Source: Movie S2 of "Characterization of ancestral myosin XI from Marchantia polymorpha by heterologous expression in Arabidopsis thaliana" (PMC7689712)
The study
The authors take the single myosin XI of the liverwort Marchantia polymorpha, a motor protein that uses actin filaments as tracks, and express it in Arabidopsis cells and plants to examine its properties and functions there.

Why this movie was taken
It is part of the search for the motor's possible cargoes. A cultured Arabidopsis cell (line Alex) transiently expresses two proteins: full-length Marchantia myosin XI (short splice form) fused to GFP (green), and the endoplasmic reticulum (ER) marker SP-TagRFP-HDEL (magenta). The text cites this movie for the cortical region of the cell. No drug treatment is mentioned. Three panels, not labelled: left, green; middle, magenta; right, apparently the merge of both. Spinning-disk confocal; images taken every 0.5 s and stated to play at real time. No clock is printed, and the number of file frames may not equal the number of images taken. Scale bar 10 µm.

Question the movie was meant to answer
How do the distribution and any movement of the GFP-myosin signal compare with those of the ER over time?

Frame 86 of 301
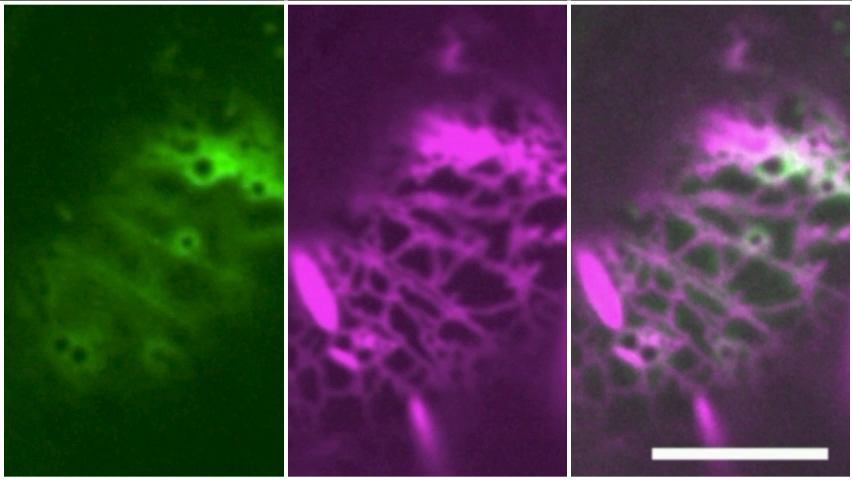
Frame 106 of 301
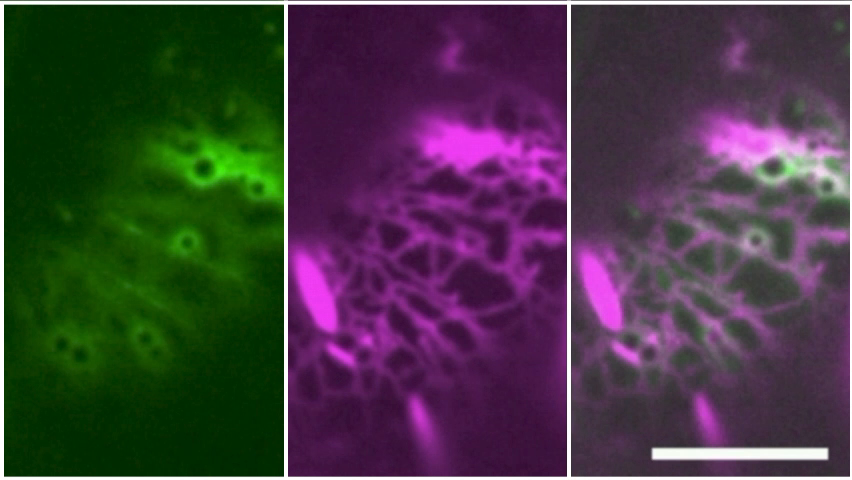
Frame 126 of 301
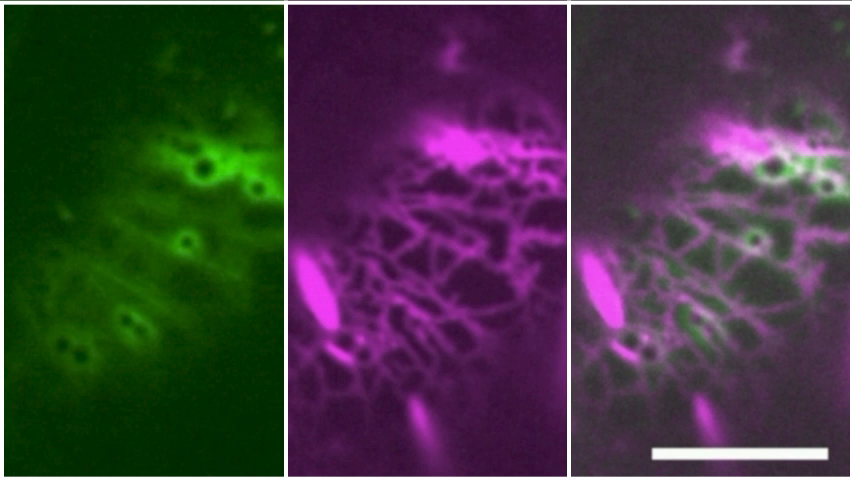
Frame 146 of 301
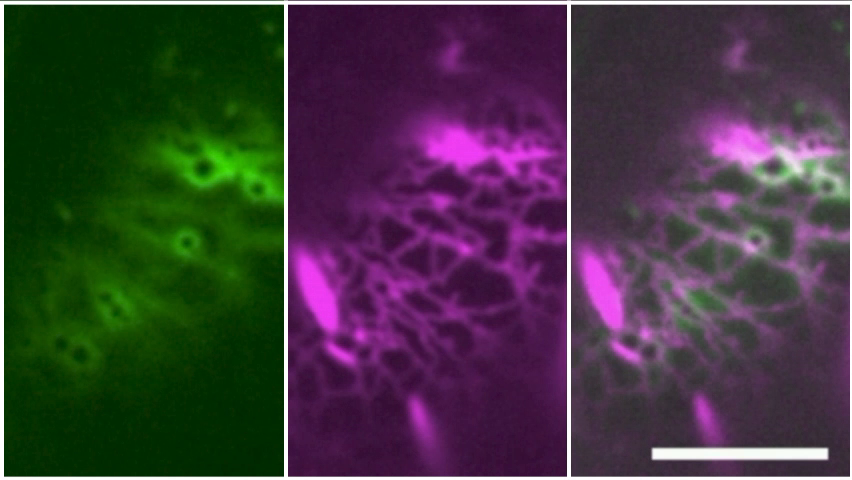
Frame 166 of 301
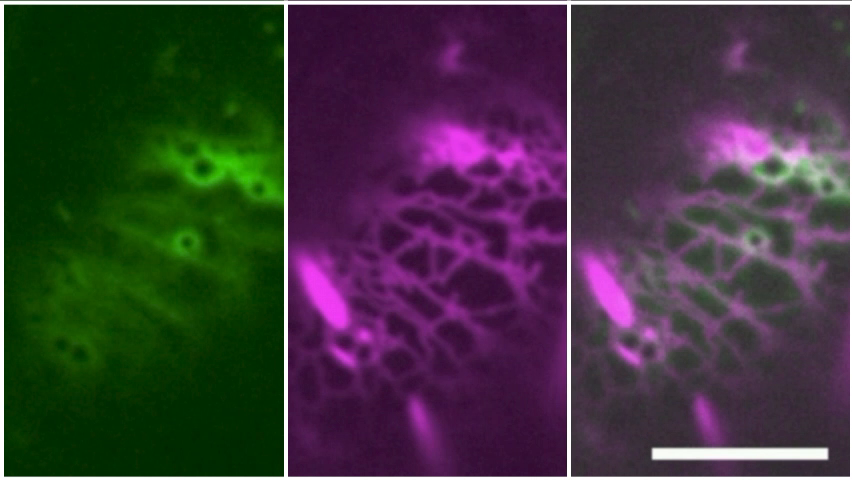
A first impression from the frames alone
A doublet of GFP-myosin-rimmed organelles travels as one unit through an ER-poor corridor and leaves the ER behind. Seen: two dark-centred organelles share a GFP halo and stay together. They shift little at first, then make successive jumps of about 1.5-1.7 µm per acquired image (about 3-3.5 µm/s, from the notes), turning as they go. Their rims arrive with them. ER strands flank them and then return to irregular mesh, and GFP also fills the ER-poor gap beside them. Inference: this is the best cargo candidate in the movie and it is not the ER. The organelles could carry motor on their surface or could be swept along in a motor-rich plug of cytosol. A second, nearly stationary doublet beside the small ER body looks similar but has fainter rims, so brighter rims might go with mobility. With only two pairs, that is a hypothesis.

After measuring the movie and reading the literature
Moving organelle pair does not leave ER behind
In one plant cell, two neighbouring organelles glide together at about 3 micrometres per second inside a broad patch of motor-rich cytoplasm, and the surroundings they pass through are rich, not poor, in endoplasmic reticulum.

What is missing comes first: no free-GFP, motor-dead or organelle-marker control exists in this material, and this is one pair in one cell. Whether the GFP surround is bound motor or merely cytosol cannot be settled.

The movement is real. The movie holds 21 acquired images, each repeated about 15 times, without drift. In five images, frames 91-165, two dark GFP-excluding bodies stay 1.04-1.07 µm apart while turning, and move at 1.1, 3.1, 3.5 and 3.1 µm/s. Constant spacing makes one persisting pair far likelier than a chain of mistaken matches. A GFP halo moves with them.

The claim that they run through an ER-poor corridor fails. In five of five images the ER signal around the pair lies above the mesh median for that image, at the 76th to 94th percentile. Nor are they simply leaving ER behind: ER there exceeds the same place two and three images before and after in five of five, and no shifted copy of the track matched the mean (0 of 275, overlapping). How far ER actually travels with the pair is less certain. Against the image just before, the rise is clear in only two of five images, and in none with a tight disc. Much of the effect is a fall after the pair has passed. In frames 91-120 ER rings or flanks a core, but in frames 136-165 its fine pattern departs from the GFP halo, and the first reader's green-rich patches are visible there.

The proposed link between bright rims and mobility also fails. The moving pair's ratio does not rise with speed, and a stationary single organelle has the strongest ratio, 2.3-2.5. The two pairs alone do differ in the direction proposed. The halo is broad, with no membrane coat resolved.

The simplest account is a parcel of cytoplasm with organelles, soluble motor and ER carried by streaming. That cause is inferred. The authors report diffuse cytosolic GFP, so GFP-excluding bodies would look rimmed, but they call it immotile. Surface-bound motor, or pulling by attached ER, remains possible.

The paper links Movie S2 to puncta moving with ER strands; Figures 3, 4 and 7 do not show this pair, and Figure S3 could not be opened. Tandem organelle movement with ER is known (PMC8990311). What remains new is a single unlabelled example. Its use is as a caution: this movie is not good evidence for a cargo other than ER.

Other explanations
(1) Myosin on the organelle surface, pair is a direct non-ER cargo (first reader): about 15%. For: halo travels with the pair, GFP excess larger than ER excess. Against: rim strength unrelated to motion, broad halo; paper's text says Golgi and peroxisome markers did not co-localise.
(2) Pair pulled by, or hitchhiking on, attached ER: about 15%, hard to separate from the best account. For: ER ring in images 6-7, ER excess. Against: decoupling in images 9-10 and weak arrival test.
(3) Different organelles matched by chance: about 3%. Spacing within 0.03 µm over 5 images speaks against it.
(4) GFP bleed-through making the ER excess: about 2%. The ER image does not copy the halo in images 9-10. Not tested with a single-colour control.
Not exclusive: a lag between the two colours would displace the pair by up to about 1.6 µm. The passages of Methods read do not state the timing, and best-match offsets changed sign, so no lag is established and fine ER-core comparison at speed is unreliable either way.

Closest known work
Nearest: PMC8990311 (opened): 47% of counted peroxisomes and mitochondria in Arabidopsis hypocotyl cells moved in tandem, with ER proposed as common mediator. Same: small organelles moving together, with ER. Differs: labelled organelles, no myosin label. Left as new: only one unlabelled pair seen with a myosin-GFP surround.
PMC4591342 (opened): organelles and inert 0.4-2.1 µm particles share velocity profiles, implying passive carriage. Organelles there average about 1 µm/s and the myosin-bound compartment about 3 µm/s, so the pair's speed does not by itself favour passive carriage.
PMC3432474 (opened): myosin XI-K:YFP mainly on vesicles aligned with motile ER, not on larger organelles.
PMC13680970 (opened): compares active, hitchhiking and flow models; ER motors affect Golgi and peroxisomes but not mitochondria, and ER movement is argued not to cause general flow, which counts against an ER-driven flow.
PMC1802837 (opened): myosin XI tail fusions label vesicles and organelles, including peroxisomes; this supports rival 1 in principle, though tails are not full-length motor.

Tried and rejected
Channel-lag and ER-core cross-correlation: offsets changed sign and plain mesh gave equally high maxima (up to 0.85), so not used. First ER null had invalid logs, redone with dark sites excluded. The ER excess was then retested with 3 disc sizes and 6 choices of comparison image; the weaker results are reported above and made me drop the wording that ER rises as the pair arrives. Elsewhere in the mesh, other GFP rises (43 overlapping site-times, mainly images 3 and 12) had a median ER excess of 0.07, so ER rises weakly with GFP in general and far less than here. Rim brightness against speed: no relation. Automatic tracking in S1 jumped to vacuole holes after frame 37; no speeds are taken from it. Drift, held frames and scale checked. Magenta fades during the movie, which inflates comparisons with later images and deflates those with earlier ones; nulls carry the same fading.

